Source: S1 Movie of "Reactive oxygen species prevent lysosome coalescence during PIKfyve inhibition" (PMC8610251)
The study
The authors work mainly with RAW 264.7 mouse macrophages in culture. They block the lipid kinase PIKfyve with the drug apilimod, expose cells to agents that generate reactive oxygen species (H2O2, rotenone, CDNB, MCB), and ask how lysosome size, number and behaviour respond.

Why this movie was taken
It is the vehicle-only control of a set of live recordings comparing lysosome motility under the different agents; no apilimod or oxidant is present here. Lysosomes (here including late endosomes and endolysosomes) were loaded with Lucifer yellow, a fluid-phase dye, for 2 h and chased for 1 h; bright spots are dye-filled compartments. Cell outlines and nuclei are not labelled. Single panel, one mid-cell confocal plane, spinning disc, one image every 4 s for about 3 min; printed clock 0:00:00 to about 0:03:01. Scale bar 7 µm. Thin pale lines are overlaid on the image; they are probably tracks from the Imaris tracking software used for analysis, but the caption does not say so.

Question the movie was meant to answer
How do lysosomes behave over about three minutes in macrophages given vehicle only?

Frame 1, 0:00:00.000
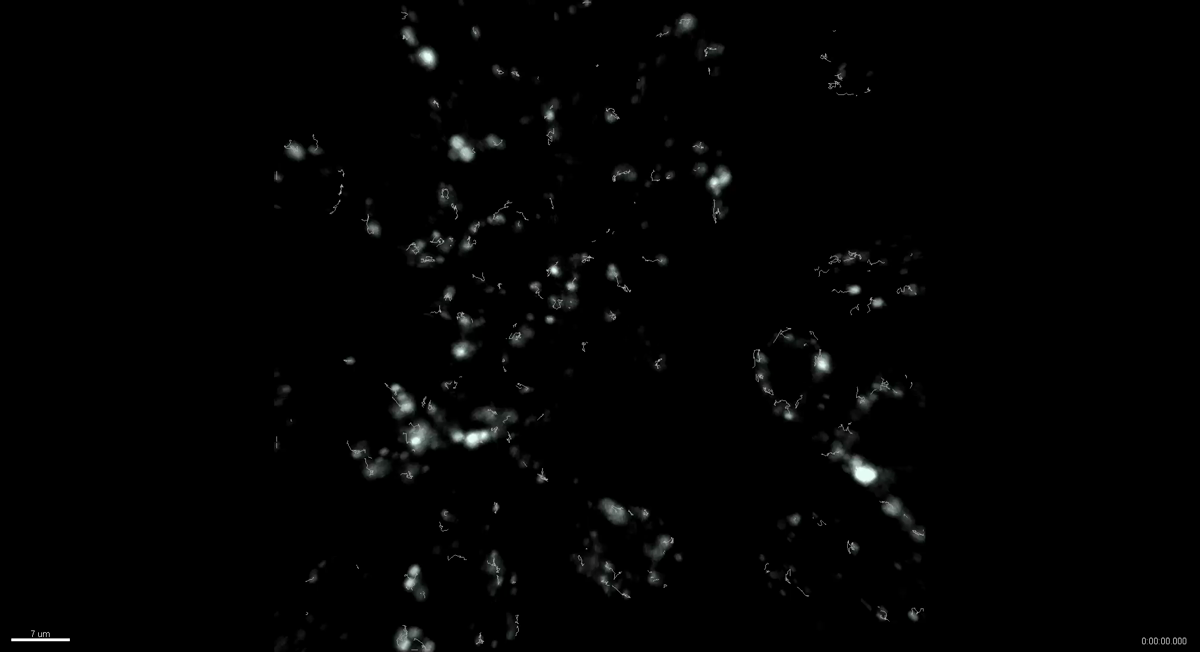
These macrophages drink in medium, probably in large part by macropinocytosis, and the Lucifer yellow taken up this way has had an hour to pass from early endosomes into late endosomes, lysosomes and their hybrids. From other work, these compartments repeatedly fuse and split, by full fusion or brief "kiss-and-run" contacts, while kinesins carry them outward and dynein inward along microtubules. PIKfyve makes PI(3,5)P2, which supports the fission side; when it is blocked, lysosomes coalesce into fewer, larger ones [PMC9304791]. With neither drug nor oxidant here, the recording sets the baseline for motility.

At the start the lysosome population is well divided: each cell probably holds many separate compartments, mostly about 0.8–1.5 µm across including optical blur, with no giant vacuoles. They differ widely in dye content, probably reflecting unequal delivery and mixing, though some dim ones may lie partly out of the focal plane. Several bright lysosomes sit in tight clusters, too close to tell docking from fusion. Others ring a dark area roughly 7 µm wide, probably an unlabelled nucleus.

One frame cannot show movement, but if the overlaid lines are full-recording tracks, most lysosomes will wander within a micrometre or two, and a few will make longer, more directed runs.

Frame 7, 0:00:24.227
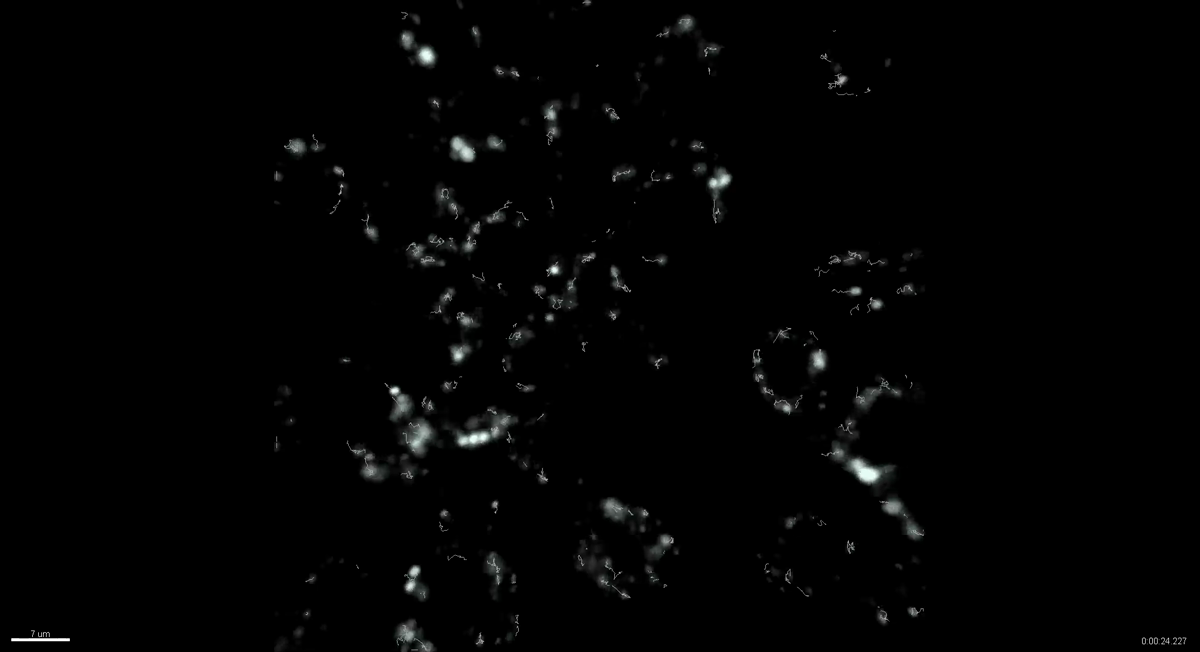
The lysosomes are jostling more than travelling: over 24 s most remain within about a micrometre of where they started, including those around the probable nucleus. From other work, this confined motion suggests tethering, crowding or opposing pulls from kinesin and dynein, which these frames cannot separate. The overlaid lines have not grown, which supports reading them as full-recording tracks.

Contacts rearrange faster than overall positions. In one bright cluster, lysosomes drew closer within the first 8–12 s, then held a row of about four distinguishable beads. They stayed separate at this resolution, so this looks like close apposition or docking rather than full fusion; brief kiss-and-run exchange would be invisible with one dye. A bright neighbour higher in the same region shifted by about 0.7 µm.

A few lysosomes brightened or dimmed, probably by moving through the focal plane. No giant vacuole formed, as expected while PIKfyve is uninhibited.

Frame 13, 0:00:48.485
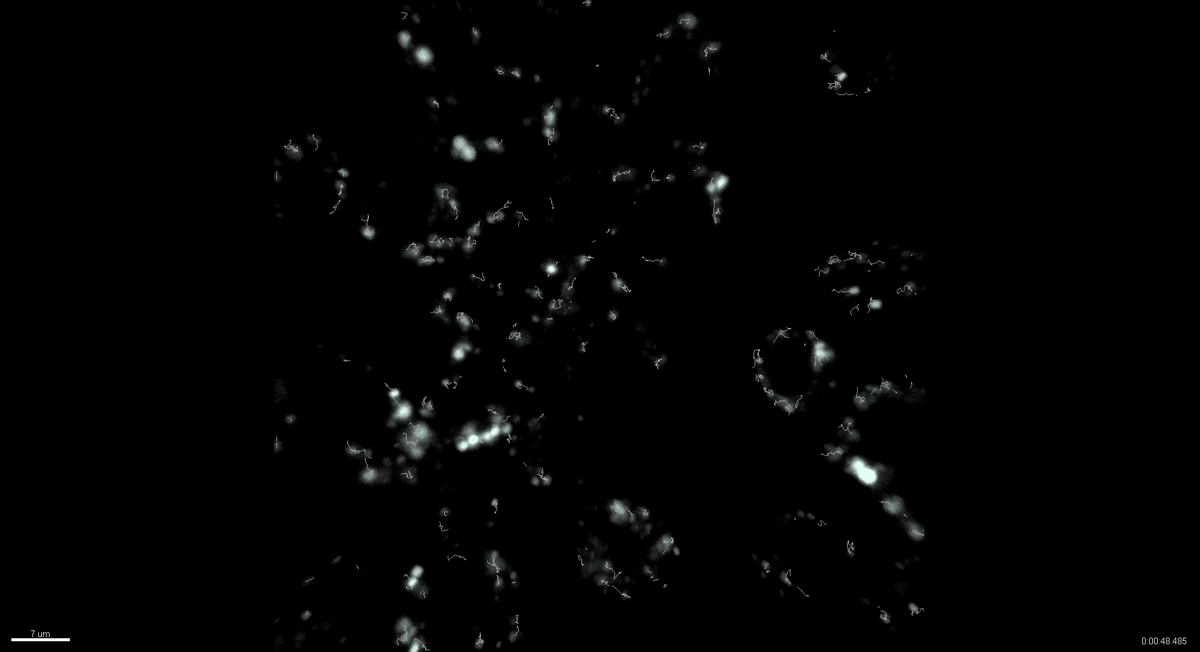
The lysosomes are still mostly jostling in place, and their docked contacts are proving durable. The row of beads noted earlier has neither merged nor scattered: from about 32–36 s it tilted, and dimmer neighbours at one end came into line and brightened, so it now reads as about five beads over roughly 6 µm. Such an arrangement could reflect lysosomes lined up along a shared microtubule, or packed into a narrow strip of cytoplasm; without labelled microtubules or cell outlines, this is a guess. The brightening probably reflects entry into focus, though dye transfer from brighter neighbours is possible.

Elsewhere, a bright doublet kept its two lobes throughout, so contact here does not quickly lead to full fusion. Another bright cluster went from an irregular mass to a clearer two-lobed form, which could be rearrangement or tilting but is not clear evidence of fission. Most lysosomes, including those ringing the probable nucleus, shifted by under about a micrometre.

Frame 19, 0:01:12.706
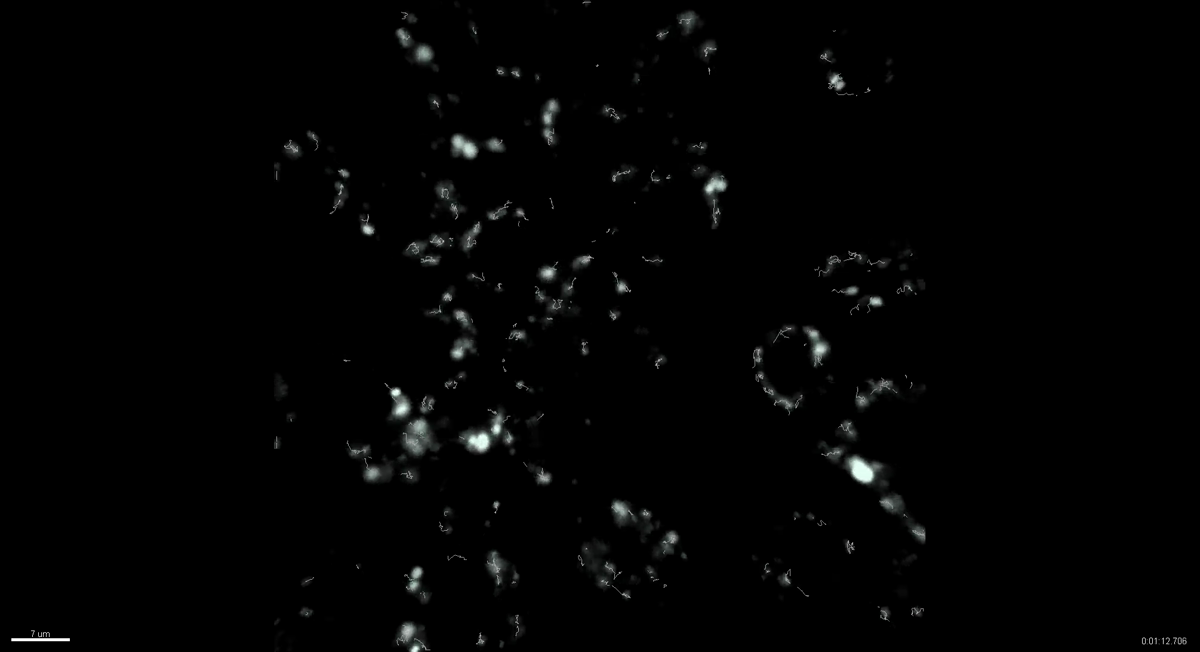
The lysosome row has folded into a compact cluster, so its contacts are less fixed than my last note implied when it called them durable. The beads held their line until about 56 s. By about 60 s, those at one end had bunched together, and by 72 s they formed a bright, lumpy mass about 3 µm across, with one or two smaller beads still trailing from it. The lysosomes probably slid together along a shared track or were drawn in by dynein. Lobes persisted in the mass for several frames, which favours packing and overlap, although fusion of some members could look the same with a single dye.

The perinuclear ring is loosening at one point: from about 52 s a lysosome became distinct from the brightest mass in the ring and slid about 1.5 µm along the nuclear margin, leaving its former neighbour nearly 2 µm behind by 72 s. Release of a docked lysosome would do this, and so would fission; the mass was already uneven, so release is likelier. In another small arc the reverse occurred, as two separate bright lysosomes came to touch by 72 s.

Most others jostled in place, so this baseline combines local confinement with occasional rapid regrouping.

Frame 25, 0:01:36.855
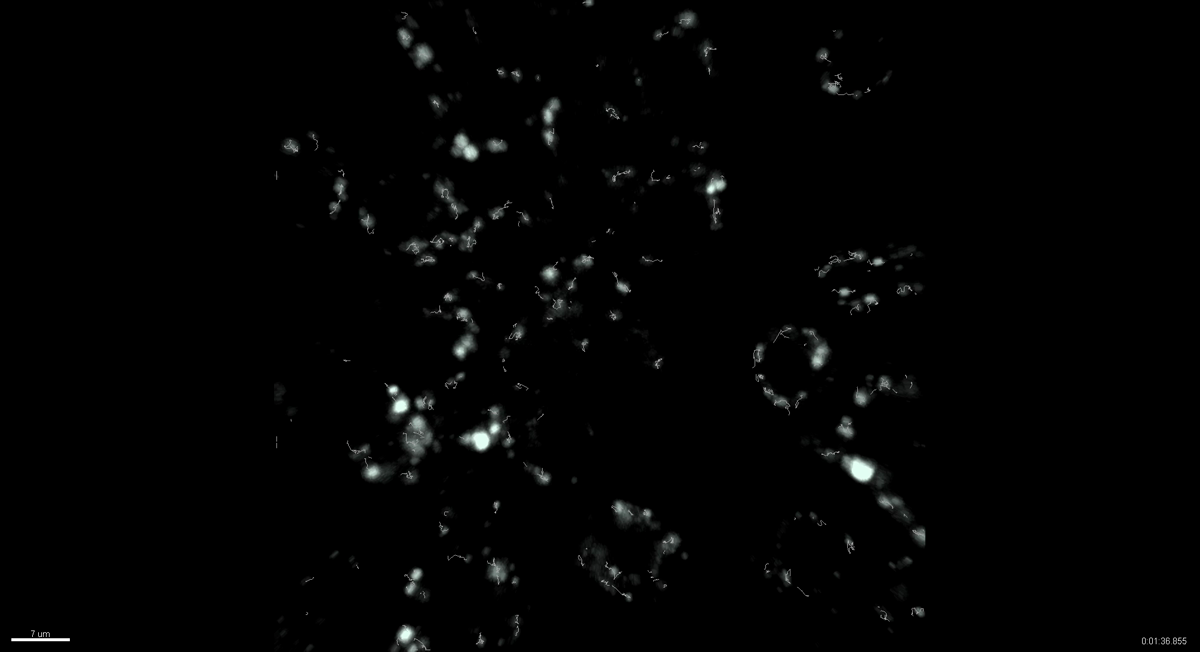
The folded lysosome cluster is now settling rather than scattering: within about 4 s its lumpy mass came to be dominated by one rounded, very bright body about 2 µm across, with a dimmer shoulder on one side and a smaller bead still distinct on the other. That arrangement then held for about 20 s. Fusion of some members would produce this, and so would a bright lysosome rolling into focus over its neighbours. Near-saturated signal and a single dye leave both open, but the surviving bead shows that the cluster has not fully merged.

Nearby, a two-lobed pair stayed in contact while its larger, blurred member became sharper and brighter from about 84 s. Focus is the likelier cause, because its partner did not dim in step, as simple dye transfer would predict.

The lysosome released from the ring's bright mass slid about another micrometre along the nuclear margin and dimmed, probably leaving focus. In the small arc, the two lysosomes that had met stayed pressed together, one dimming for several seconds around 90 s. Most others shifted by less than about a micrometre, so the rapid regrouping of the previous interval was largely a burst, followed by a return to local jostling.

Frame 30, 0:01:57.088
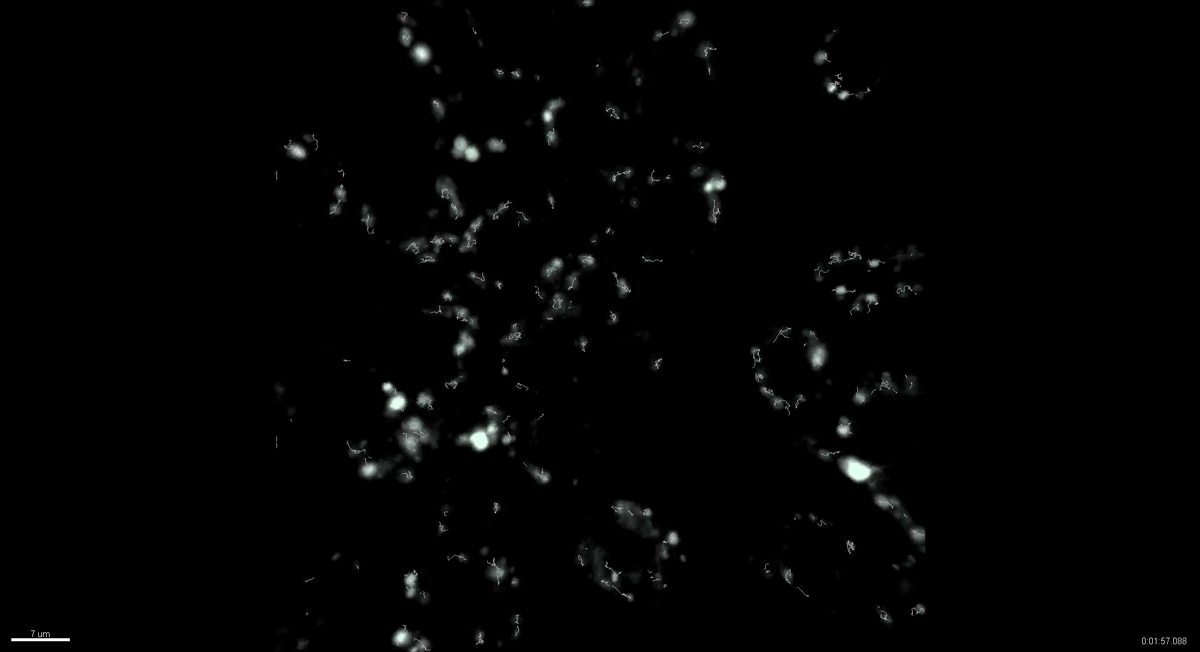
Two lysosomes in the small arc are letting go of each other after a contact of about half a minute. They had been pressed into one elongated outline since about 73 s; between about 101 and 105 s they parted into two round bodies, and by 117 s their centres were about 1.6 µm apart. Because two separate lysosomes were visible before they met, undocking is likelier than fission of a single one. A kiss-and-run contact would look the same, since one dye cannot show exchange, and dimming during the contact interrupts their identities.

Elsewhere the population keeps jostling. The folded cluster neither scattered nor collapsed completely: its bright body kept its size, with a dimmer shoulder and the smaller bead still distinguishable. The nearby bright lysosome and its small partner shifted together by roughly half a micrometre while remaining two lobes, which suggests a physical link or a shared track, although movement of the surrounding cytoplasm could carry both.

One lysosome brightened from about 108 s as it became elongated and moved slightly, probably entering focus. Another, bright and round at first, dimmed into a broader, irregular patch by 117 s; defocus or rearrangement of overlapping neighbours is likelier than fission, since no separate daughter moved away. The perinuclear ring stayed in place, and no giant vacuole appeared.

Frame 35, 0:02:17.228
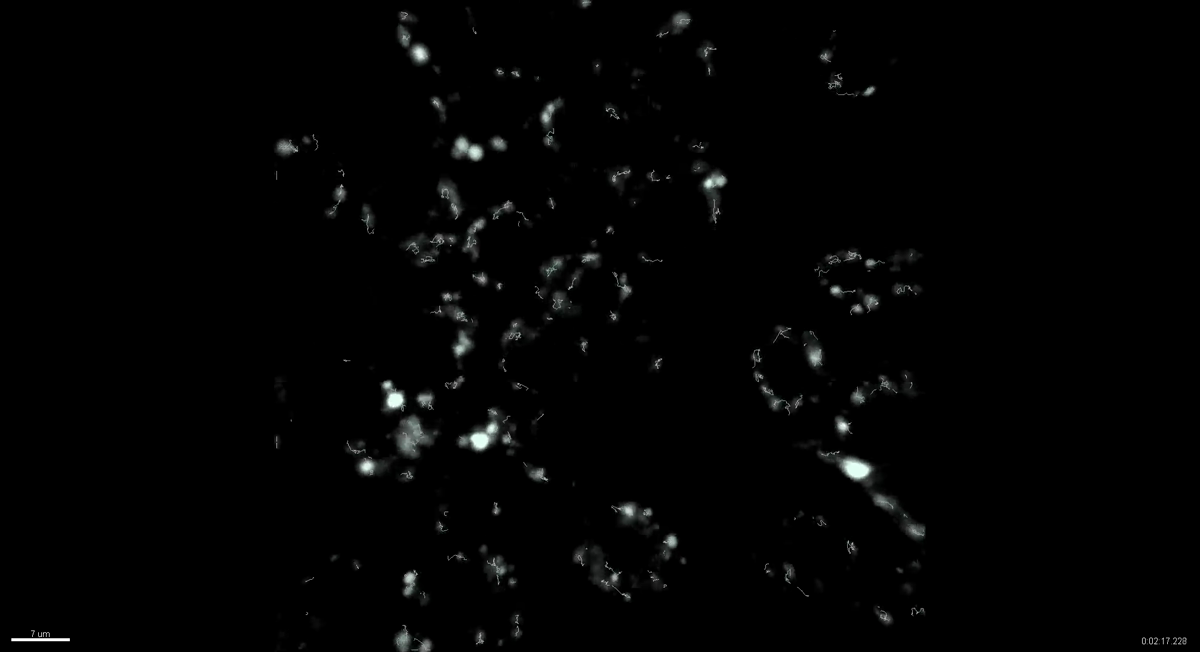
Against the background of jostling, one lysosome now makes the kind of directed run that motors on microtubules can produce. In the small arc of lysosomes around a dark, probably nuclear area, the one that had just parted from its neighbour moved about 3 µm along the arc. Nearly all of this came between about 125 and 137 s, in three successive forward steps of roughly 0.8–1.1 µm each, or about 0.2 µm/s. It followed one overlaid line past its end and stopped on a separate short one, leaving a gap behind. The abrupt start and persistent direction suggest that motor pulling briefly won over tethering, but without a marked cell centre I cannot tell kinesin from dynein. Another lysosome shifted more gradually.

Contacts remain adjustable: a touching bright pair spread slightly while both members stayed whole, and the folded cluster's small bead became brighter and easier to distinguish beside its large body. That again argues against complete merging, though a focus change could contribute. Beside another probable nucleus, a diffuse patch sharpened into a compact bright lysosome, probably by entering focus. Most others stayed within about a micrometre.

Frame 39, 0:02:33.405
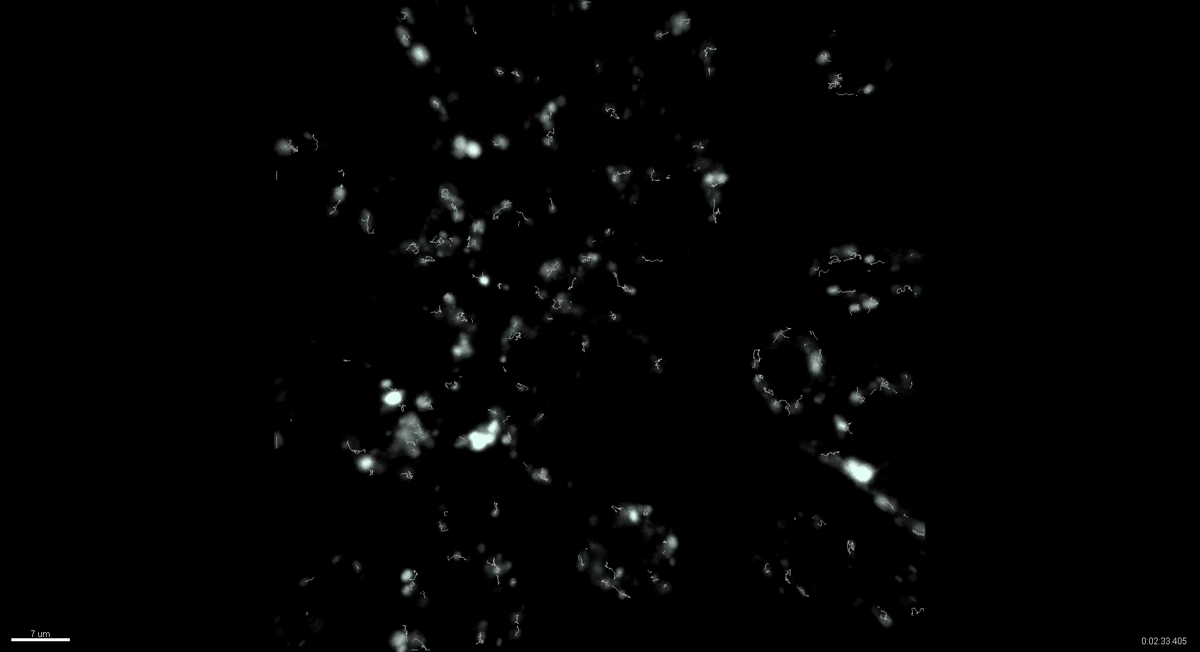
The folded cluster is rearranging again, so the settled arrangement of the past 40 s was a pause. From about 141 to 153 s its rounded bright body became irregular and elongated, and its small bead became continuous with it in a lumpy mass about 4 µm long. The bead still shows as a lobe, so lysosomes pressing together, or one rising into focus between them, explain this as well as fusion; near-saturated dye hides any membrane between them. The earlier suggestion that the rounded body might itself be a fusion product is weakened, because it may have been several packed lysosomes.

A new kind of shape has also appeared: a thin, dim, curved thread about 4 µm long now bridges two groups of lysosomes, resolving from scattered faint spots at about 145–149 s into a nearly continuous line by 153 s. It is probably a tubule drawn out from a lysosome, although a row of tiny vesicles or a tubule drifting into focus would look alike.

Elsewhere, a dim lysosome became compact and bright from about 145 s while barely moving, probably by entering focus, since no neighbour visibly dimmed in exchange. The touching pair that had spread drew slightly closer again but kept two lobes. Most others, including the perinuclear ring, jostled locally, and the lysosome that made the directed run stayed near its endpoint.

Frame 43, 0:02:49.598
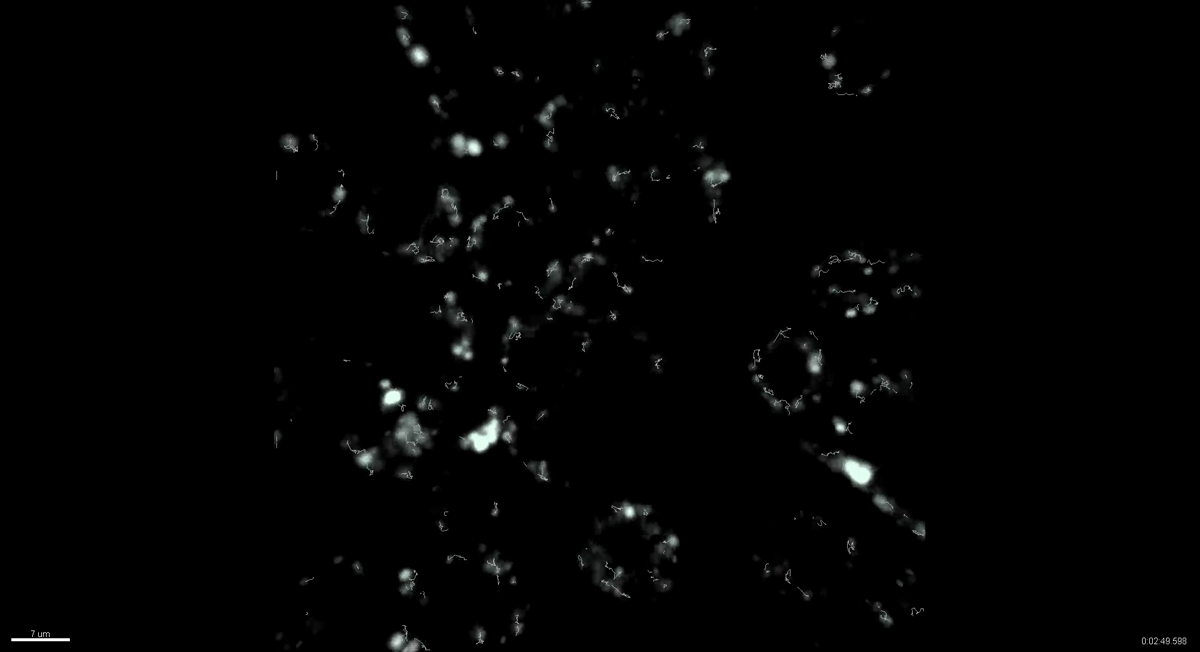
The folded cluster is holding its new shape, so its latest rearrangement was another short burst followed by a pause. For 16 s its lysosomes kept a lumpy outline about 4 µm long with lobes still visible. Persistent lobes favour packed, separate compartments over complete fusion, since a fully fused lysosome would be expected to round up, though near-saturated dye could hide partial joining.

The thin thread between two lysosome groups has become continuous and lasted the whole 16 s, curving rather than breaking into moving spots. That favours a dye-filled tubule over a passing row of vesicles, though it does not show whether the two groups share contents. In another bright group, a further compact lysosome became distinct beside two others at about 165 s, probably by coming into focus.

The small lysosome that brightened at about 145 s dimmed again between roughly 157 and 161 s while barely moving, with no neighbour clearly gaining dye. This supports a passage through the focal plane rather than dye transfer. The lysosome that made the directed run also faded, probably for the same reason. Another, once round, became about 2.5 µm long; a tubule is possible, but a blurred neighbour coming into view beside it is likelier. The perinuclear ring merely jostled.

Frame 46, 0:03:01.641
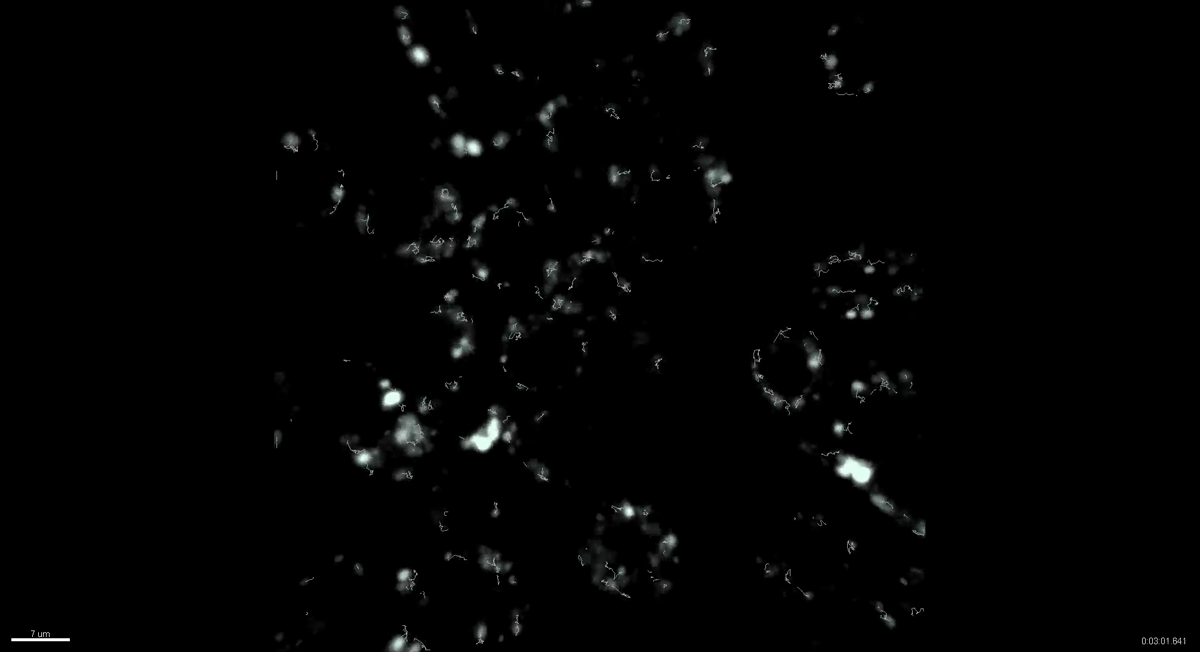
The lysosomes end the recording as they began, mostly confined but with contacts that rearrange in seconds. In an elongated chain, the brightest body already had two joined lobes; beside one of them, a dim, blurred shoulder became a bright third lobe between about 174 and 178 s and then persisted. A docked lysosome rising into focus or rolling out from beside its neighbour is likelier than fission, because the shoulder was already there and no daughter separated. Dye transfer is possible, since near-saturation would hide any loss from the larger lobes.

The thin thread between two lysosome groups was still present at the end, fainter in places. The folded cluster kept its lumpy form, with a notch that again favours packed compartments over complete fusion. The perinuclear ring only jostled.

Over three minutes, then, vehicle-only macrophages showed local confinement, bursts of regrouping, a few separations of touching lysosomes and rare directed runs, with no giant vacuoles and no obvious overall coalescence. Lysosomes that could be followed throughout ended typically about 1 µm from where they began, and about nine in ten stayed within 2 µm. Balanced fusion and fission could underlie this stability, but one dye in one plane did not resolve an unequivocal example of either.

